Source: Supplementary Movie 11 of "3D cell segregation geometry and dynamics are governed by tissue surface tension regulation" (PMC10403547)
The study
The authors mix two vertebrate cell types in suspension in non-adherent agarose wells, film the three-dimensional aggregates, and test how the actomyosin contractile system affects the way the cells aggregate and arrange themselves.

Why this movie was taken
It tests a change made in only one of the two cell types. Human A431 epithelial carcinoma cells overexpress wild-type S100A4, a protein that inhibits assembly of non-muscle myosin 2 into filaments, and also express GFP (green). They are mixed with human HT1080 fibrosarcoma cells carrying a red fluorescent label (red). Colour therefore marks cell type, not myosin activity. A companion movie uses A431 cells with an inactive mutant S100A4 as the control. Left panel: 3D reconstruction from structured-illumination optical sections, in a drawn box. Right panel: simultaneous conventional epifluorescence of an aggregate, seen from below. Images were taken about every 10 min; the printed clock runs from 1.0 h to 49.0 h after mixing. Scale bars 100 µm.

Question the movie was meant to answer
How are the green and red cells arranged within the aggregate over time, and does either type come to occupy a particular position?

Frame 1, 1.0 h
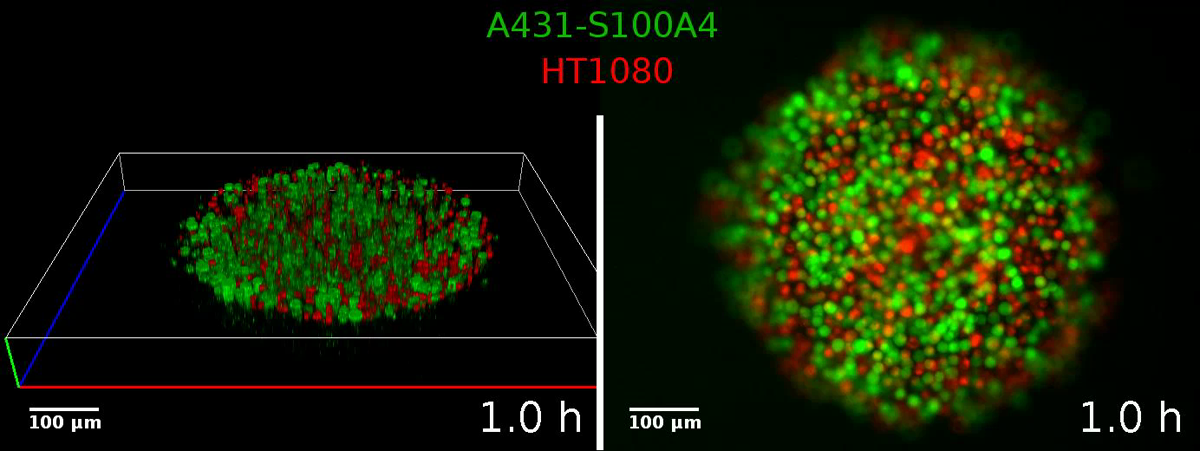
Two human tumour cell types have been thrown together and must now build a tissue from scratch. Because agarose offers no foothold, the cells can pull only on each other. Known from other work, A431 carcinoma cells adhere mainly through E-cadherin, while HT1080 fibrosarcoma cells are mesenchymal and rely largely on N-cadherin. In such mixtures, cadherin bonds widen contacts, while cortical actomyosin sets the tension at each cell-cell and cell-medium surface. The balance of these forces decides whether an aggregate rounds up and which cells end up inside. Here only the A431 partner is altered: its extra S100A4 should bind non-muscle myosin 2 heavy chains and hinder filament assembly, probably lowering its contractility. The fluorescence reports cell identity, so any mechanical change has to be inferred from arrangement and shape.

At 1 h the population is still essentially a settled suspension. Most cells remain round and individually outlined, showing little flattening against neighbours, and they form a broad, shallow disc nearly 600 µm across rather than a compacted spheroid. Both types occur at the rim and centre. Small same-type clusters could be chance or early adhesion. Intermediate hues probably reflect overlapping out-of-focus cells, not fusion. Neither type yet holds a preferred position.

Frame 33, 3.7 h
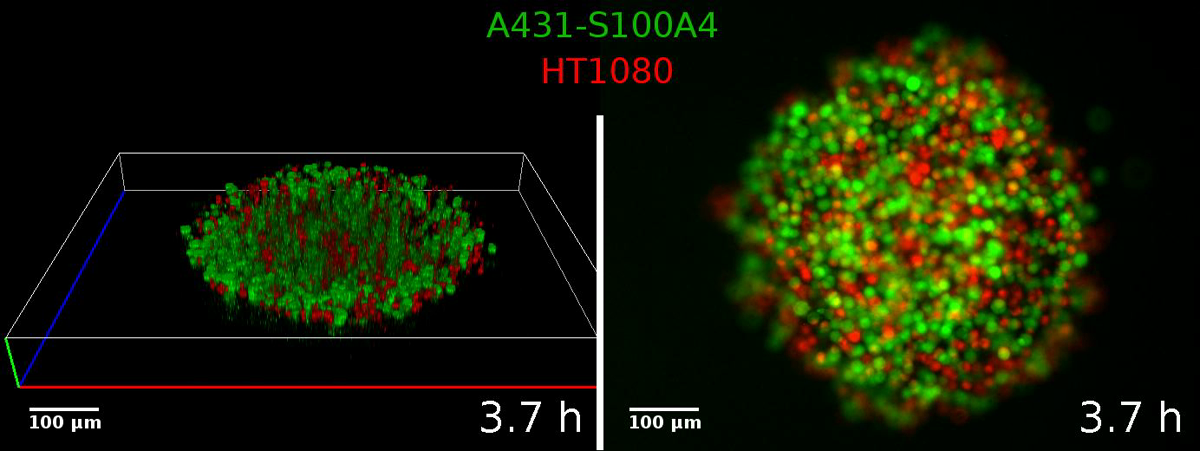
The cells are starting to grip one another and draw the loose sheet together, though they remain far from a spheroid. The aggregate draws in only slightly, its mean diameter falling by about a twentieth (from about 560 to 535 µm, a tenth of its area), while its smooth rim becomes scalloped into lobes separated by notches. That pattern suggests neighbouring cells pull into local clusters before tension is shared across the whole population. Inside, small same-type groups, including a compact HT1080 knot, become more conspicuous, although dark gaps take up about as much of the interior as before. New cadherin bonds with cortical actomyosin pulling on them would probably produce this, although settling and cells shifting in depth could contribute. Identical images persist between updates, so the apparent pauses and jumps say nothing about the pace of contraction.

Both types still occupy rim and centre, so compaction has begun before any clear radial sorting. The A431 cells join in despite their S100A4, but whether they pull actively or are carried by HT1080 contraction cannot be told here.

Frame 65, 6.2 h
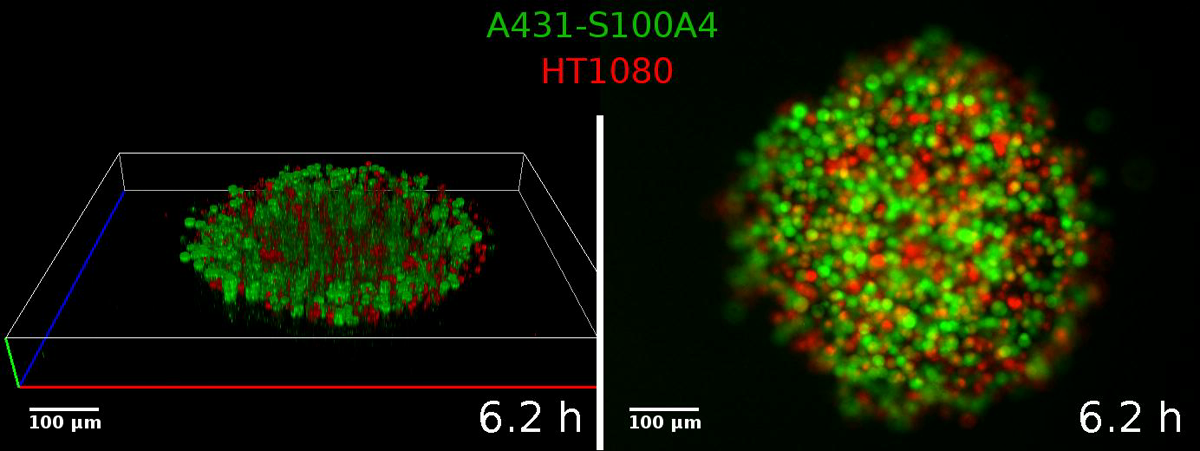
The mixture mostly reshuffles locally over this interval, with little further drawing-in as a whole: the aggregate keeps nearly the same width and remains a shallow disc with a lobed rim. Adhesions are therefore holding the population together, but the cells have not generated enough net tension, or transmitted it far enough, to round it up.

Within the disc, many individual cells shift position or depth, while a few HT1080 groups survive the reshuffling. One near the edge becomes a compact wedge whose members are harder to tell apart, as expected if these cells widen their contacts with each other, though blur from overlapping cells could add to this. Many A431 cells still look round and separately outlined. Weak cortical contractility from S100A4 could contribute, but so could slow early E-cadherin adhesion; only the mutant control could separate these.

Both types still share the rim and centre, so small same-type patches have not become radial sorting.

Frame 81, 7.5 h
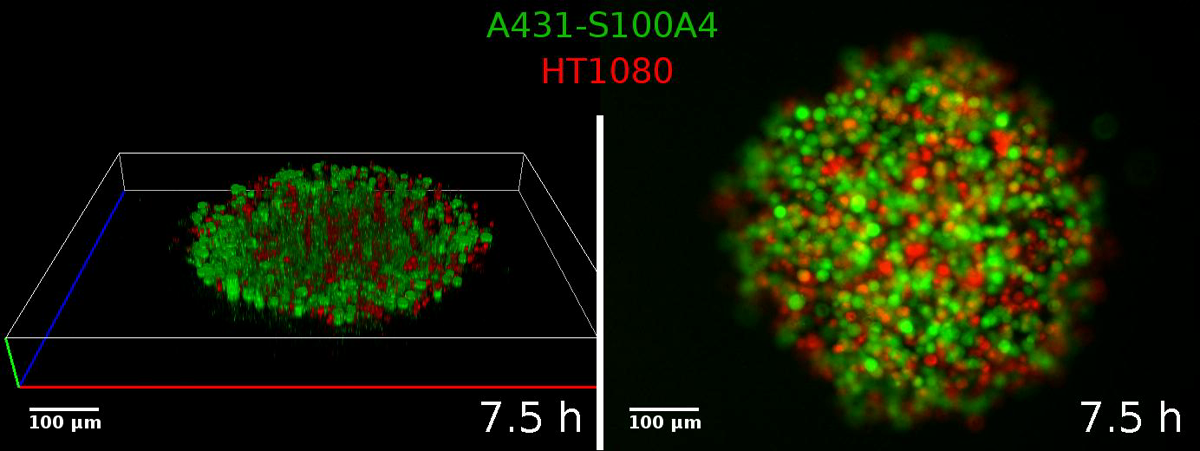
The aggregate holds its width and lobed outline while its cells go on changing neighbours, joining like partners only in places. A few A431 cells that were separate discs now run together as a short chain toward the loosely packed flank. This is what early E-cadherin contacts would probably produce as they spread between like neighbours, though a slight loss of focus would also soften the outlines. Across the tissue as a whole, contacts have not tightened: dark gaps take up about the same share of the interior, opening among some A431 cells along one flank.

The compact HT1080 wedge near the edge persists, which favours a stable adhesive cluster over a chance overlap. Other HT1080 cells nearby remain small, round and loosely packed beside dark gaps, so cohesion is uneven even within the type whose myosin was not altered. The remaining roundness of the A431 cells therefore cannot be credited to S100A4 alone.

These differences arrive in essentially one image update, so they give no rate. Both types still occupy the rim and interior: the patches are coarsening slightly at most, with no radial order.

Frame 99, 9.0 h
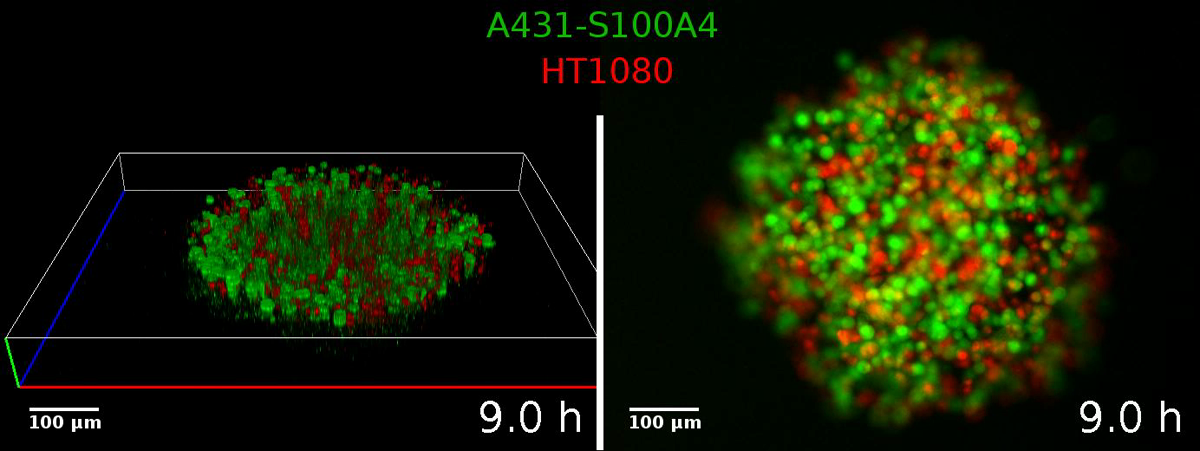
The cells are still exchanging neighbours and building patchy contacts, while the aggregate as a whole does not contract: it keeps almost the same width and stays a shallow, lobed disc. Inside, HT1080 cells now form more irregular, connected groups, and A431 cells lie in small patches between them. Like cells probably hold on longer when they meet, but cells shifting in depth could also make such groups appear.

The HT1080 wedge near the edge no longer stands out, so my earlier reading of it as a stable adhesive cluster was too strong; its cells may have dispersed or moved out of focus. Along one side, the rim lobes blur and a notch deepens, perhaps because local pulling lifts the margin, although a focus change would look similar. HT1080 cells beside the dark gaps remain small and loosely joined.

Both types still occupy rim and interior, so neighbour exchange has produced no radial order.

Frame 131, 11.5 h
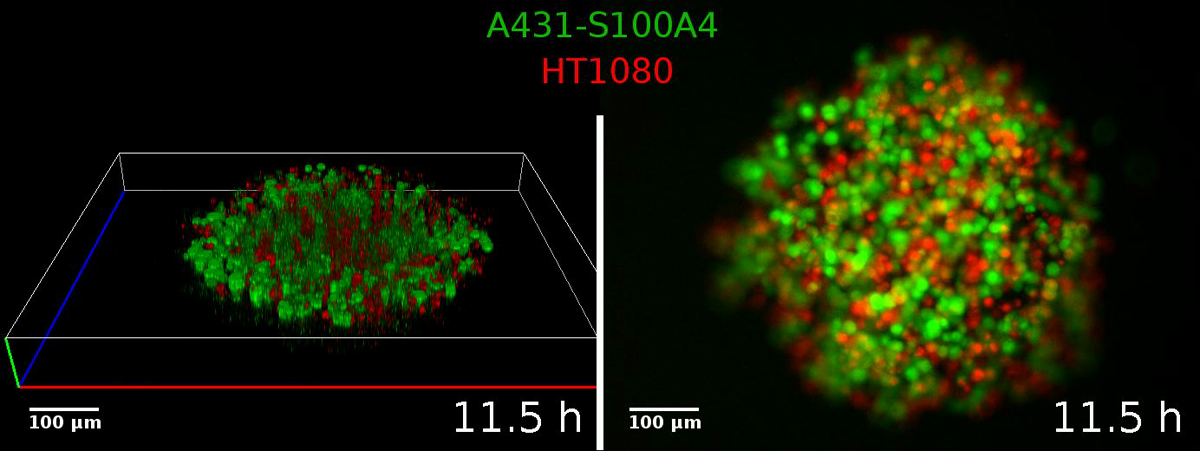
The aggregate is still joining up locally without contracting as a whole: its width barely changes and it remains a shallow, lobed disc. Below the middle, several A431 cells now run together as a bright, continuous band where separate discs were easier to pick out before. Growing E-cadherin contacts probably hold and flatten these like cells together, so lowered myosin assembly evidently does not prevent A431 cells from clustering. A few HT1080 cells toward one edge also blend into a compact clump, although overlap in depth could exaggerate both effects.

Cohesion stays uneven. Dark gaps open around round A431 cells near one margin, and small HT1080 cells still sit loosely beside the older gaps on the opposite side. Local pulling may tear weak contacts as it tightens others.

In the 3D view, A431 clumps catch the eye along the near rim and HT1080 cells in the middle, but they did so just as much at 6 h, and HT1080 cells make up about the same share of the signal at the rim as at the centre. No radial bias has built up.

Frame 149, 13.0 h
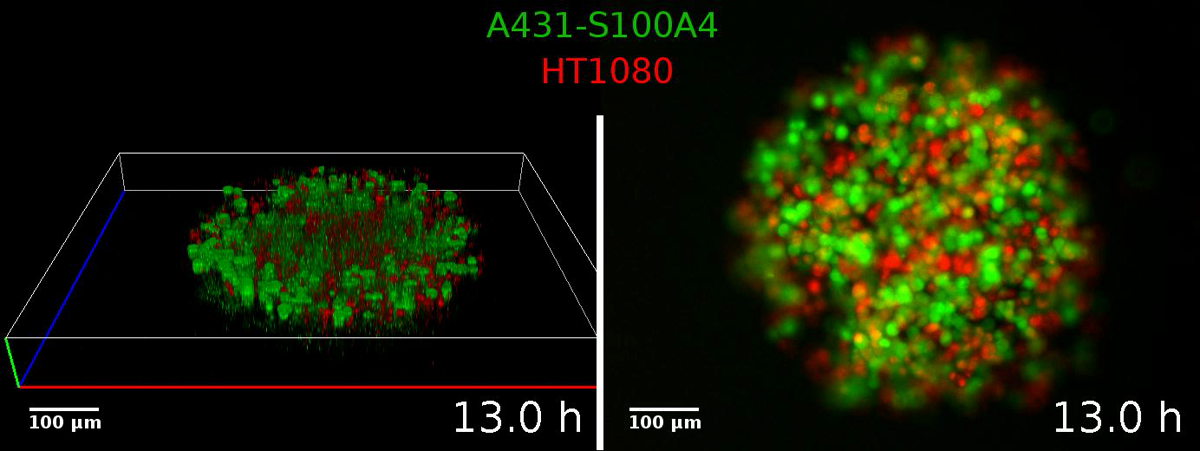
The aggregate is drawing in again, modestly: its width falls by nearly a tenth and its mean diameter by about 3%, mainly because the ragged lobes along one flank retract and that margin becomes smoother. Cells there are probably now linked well enough for pulling to spread along the rim, although a deeper notch still interrupts it lower on the same side. It remains a broad, shallow disc.

Inside, the loose HT1080 region packs in: its dark gaps shrink to less than half their earlier share of that flank. The gaps around round A431 cells near the opposite margin remain open, so cohesion is still catching up unevenly. HT1080 cells near the middle gather into a short, irregular band, while A431 patches beside it become broader and harder to resolve into single cells, consistent with widening like-cell contacts, though blur contributes.

A431 clumps remain conspicuous at the rim in the 3D view, but HT1080 cells are there too, and A431 cells still fill much of the interior. Local patchiness is growing without clear radial sorting.

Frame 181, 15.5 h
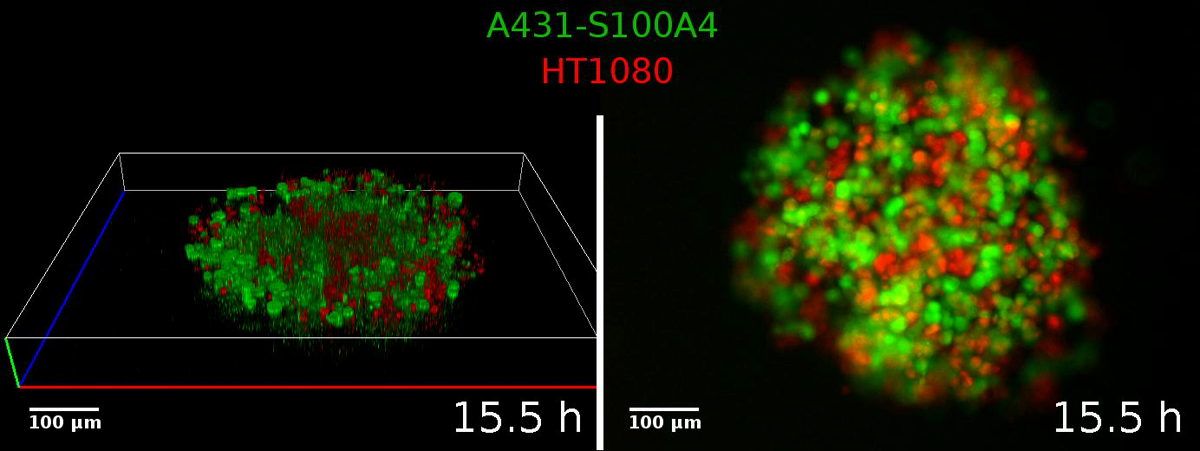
The cells are now coarsening their contacts into larger patches while the margin pulls in unevenly. Overall width barely changes, but the lobe below the notch withdraws and the opposite upper flank straightens, giving a more angular disc. Tension is probably carried along some stretches of rim but not yet shared around all of it.

Inside, the HT1080 band near the middle persists, and its cells blend into a thicker clump, which favours real cohesion over chance overlap. Below it, A431 cells merge into a broad patch, and a few nearby look elongated rather than round. They are probably being deformed by tightening contacts, as softer, low-myosin cells might be, though blur contributes and only the control could test S100A4's part.

HT1080 and A431 cells each hold about half of the outline seen from below, and in 3D the balance between them is no different at the rim and at the centre than it was at 11.5 h. Like cells are therefore finding each other before either type takes up a position.

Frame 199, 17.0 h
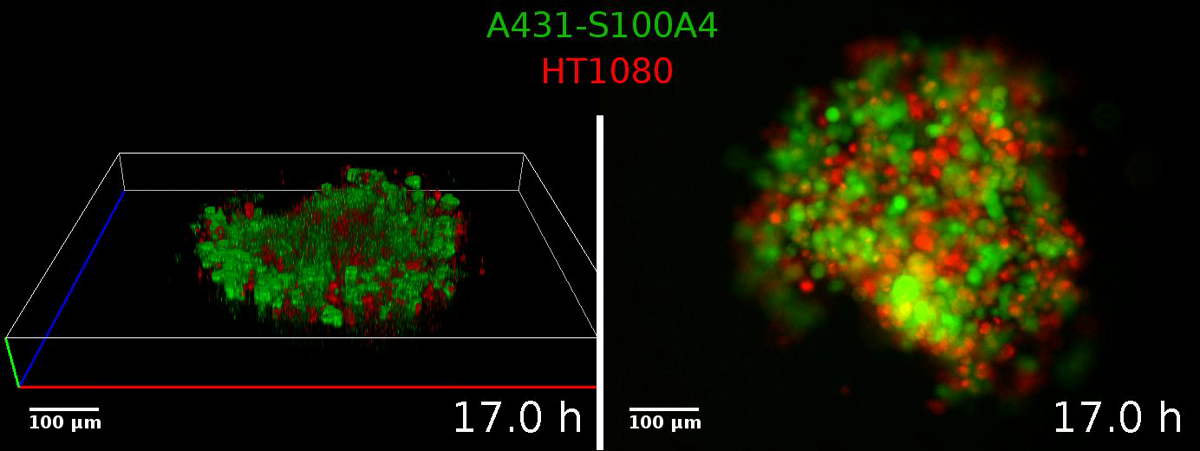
The aggregate is now contracting lopsidedly. The margin at the old notch pulls inward by roughly a cluster's width, turning the disc into a bent, kidney-like shape and cutting its projected area by about 15%, the largest retreat so far. Most of it comes in one image update and a smaller step follows, so its true speed is unknown. Tissue connected this well can transmit force over many cells, but with no foothold an uneven pull probably buckles or folds the sheet instead of shrinking it evenly. The 3D view supports this, with a dip beside a raised hump.

At the inner edge of the indentation, the A431 patch condenses into a bright mass with few visible cell borders. Piled-up cells would brighten it without any change in GFP. S100A4 has not stopped these cells compacting, although HT1080 cells alongside could be doing the pulling.

The central HT1080 band is now more broken up. Seen from below, HT1080 cells have gone from about half of the outline to about 70% of it, the first sign that they favour the margin, though the fold itself could have brought them there. Both types also remain inside.

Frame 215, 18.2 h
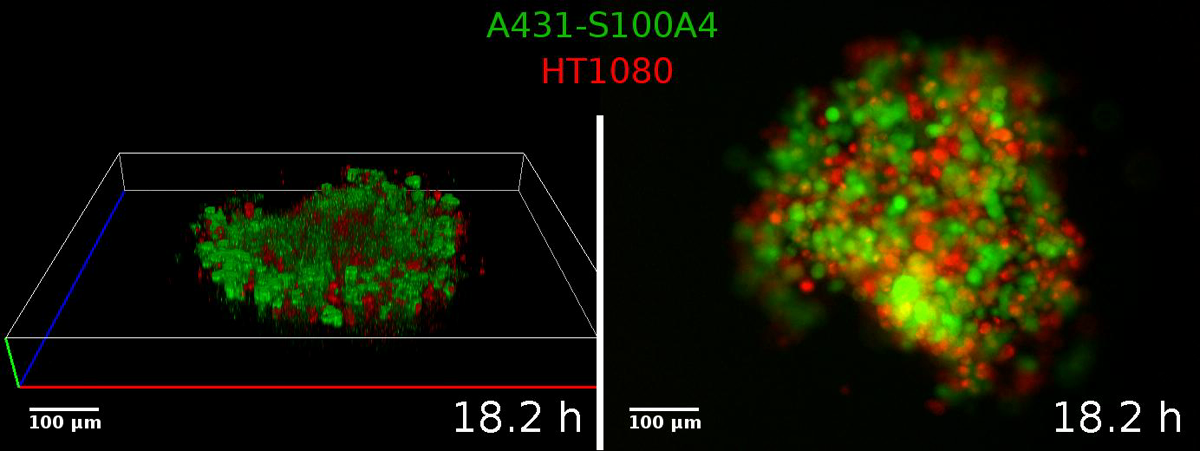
The aggregate shows no resolvable change here: the bent outline, the bright A431 mass at the inner edge of the indentation and even single round cells along the loose flank keep the same positions and shapes. In a living mixture that has been exchanging neighbours, such complete stillness over more than an hour is unlikely. This is most probably one image held while the clock advances, so it gives no evidence that contraction has stalled or that the fold is mechanically stable.

What can be read is the state already reached. Cells are packed tightly beside the indentation, while small HT1080 cells and scattered A431 cells remain loosely joined with dark gaps on the opposite flank, so cohesion is still uneven across the tissue. Both types still occupy rim and interior, leaving the question of radial sorting where it was.

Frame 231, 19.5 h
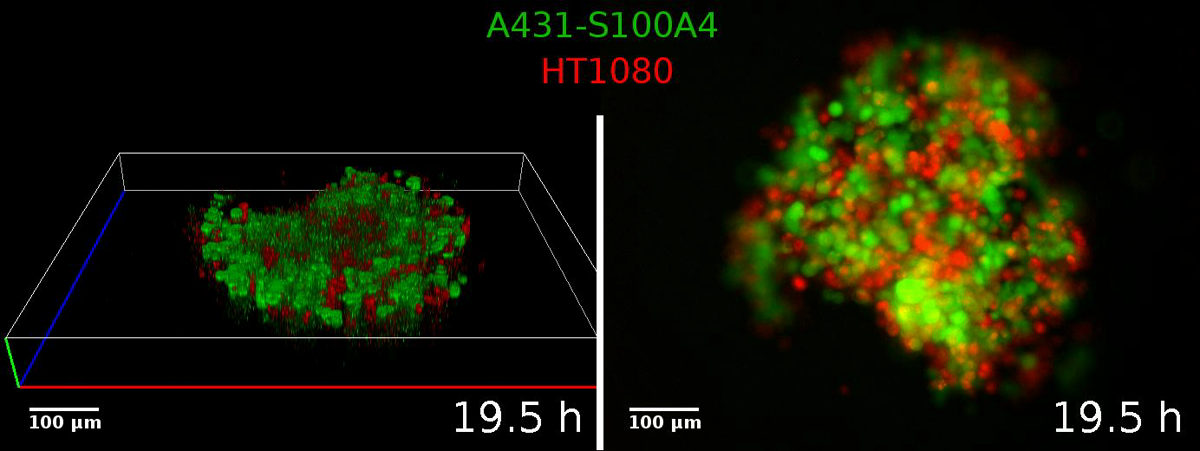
The aggregate is folding further and coarsening its same-type patches, still without rounding up. Its width barely changes, but the arm beside the indentation now hangs as a blurred, A431-rich flap, and a dark cleft deepens in the loosely joined opposite flank. Pulling within better-connected regions probably opens seams where contacts are weak, though sheet tilt could also expose this gap.

HT1080 cells near the middle gather into a more compact clump and short bands, consistent with their holding one another as neighbours exchange. The A431 mass spreads into a broader patch in which several rounded outlines are visible, so the missing borders I took for condensation at 17.0 h were probably partly overlap and blur.

HT1080 cells line the outer edge of that A431 patch, and in 3D their groups reach both the middle and the near margin. Local segregation is growing, but A431 cells do not enclose HT1080 cells. The change comes in essentially one update, so its rate is unknown.

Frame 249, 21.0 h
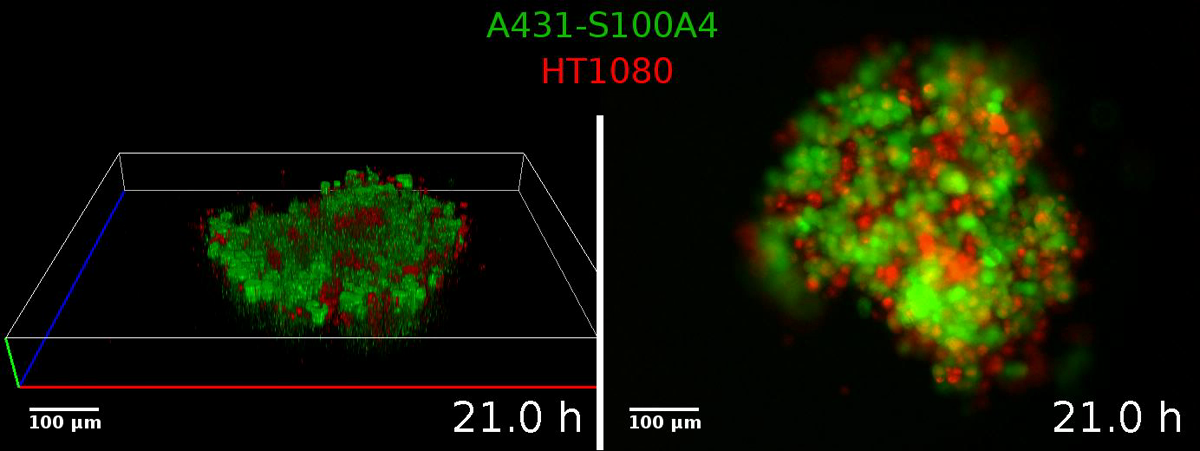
The aggregate is contracting again, slightly, as like cells consolidate into smoother patches. It narrows by a few percent, mostly because the blurred, A431-rich flap is drawn back toward the body and the indentation becomes shallower. Cells across that fold therefore probably remain joined well enough to pull the arm in, though sheet tilt could also shorten it. The loosely joined opposite flank stays notched, so tension is still not shared around the whole rim.

A431 cells beside the indentation and toward the upper margin blend into broader, rounded clusters, while HT1080 cells gather in a clump against the bright A431 mass and in short strings between other A431 patches. Each type probably widens its like-cell contacts and squeezes the other into the gaps, although blur exaggerates the smoothing.

In 3D, A431 cells form a more continuous surface, but HT1080 groups still reach the near margin and fill patches in the middle. Segregation is coarsening locally, without enclosure. The changes fall in two image updates, so their pace is unresolved.

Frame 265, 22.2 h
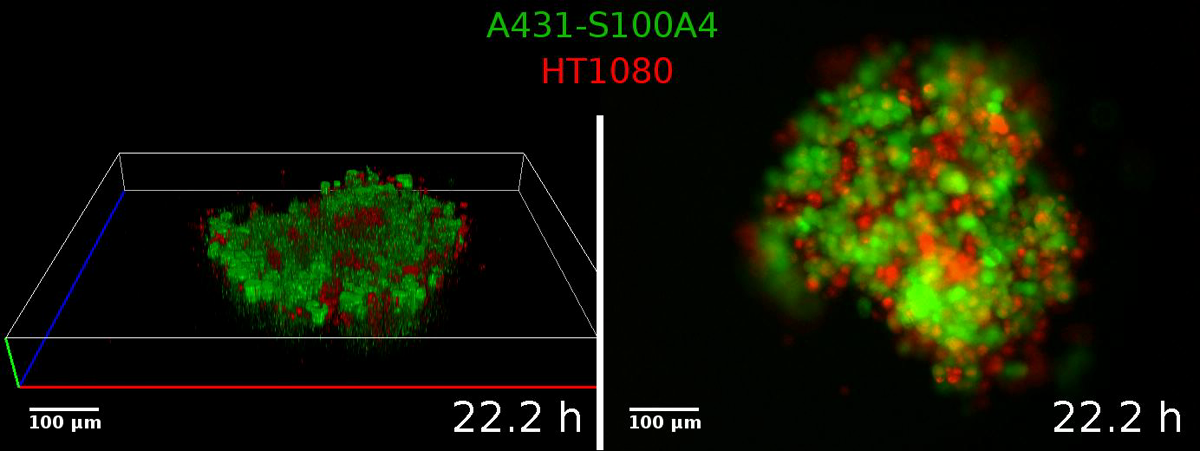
The aggregate shows no resolvable change over this interval: the indentation, the blurred A431-rich flap, the HT1080 clump against the bright A431 mass and even single cells along the notched flank all keep their places. Because these cells were still exchanging neighbours in earlier updates, this is most probably one held image and not a mechanical standstill, so it says nothing about whether contraction or sorting has paused.

The state already reached still bears on the question. Small HT1080 cells lie along the outer fringe of the loosely joined flank, outside many A431 cells, while other HT1080 groups sit deep in the interior. A431 patches likewise occupy both zones. After about 22 h, like cells are therefore grouped locally, but neither type holds the core or the surface. Whether lowered A431 contractility causes this incomplete order can be judged only against the mutant control.

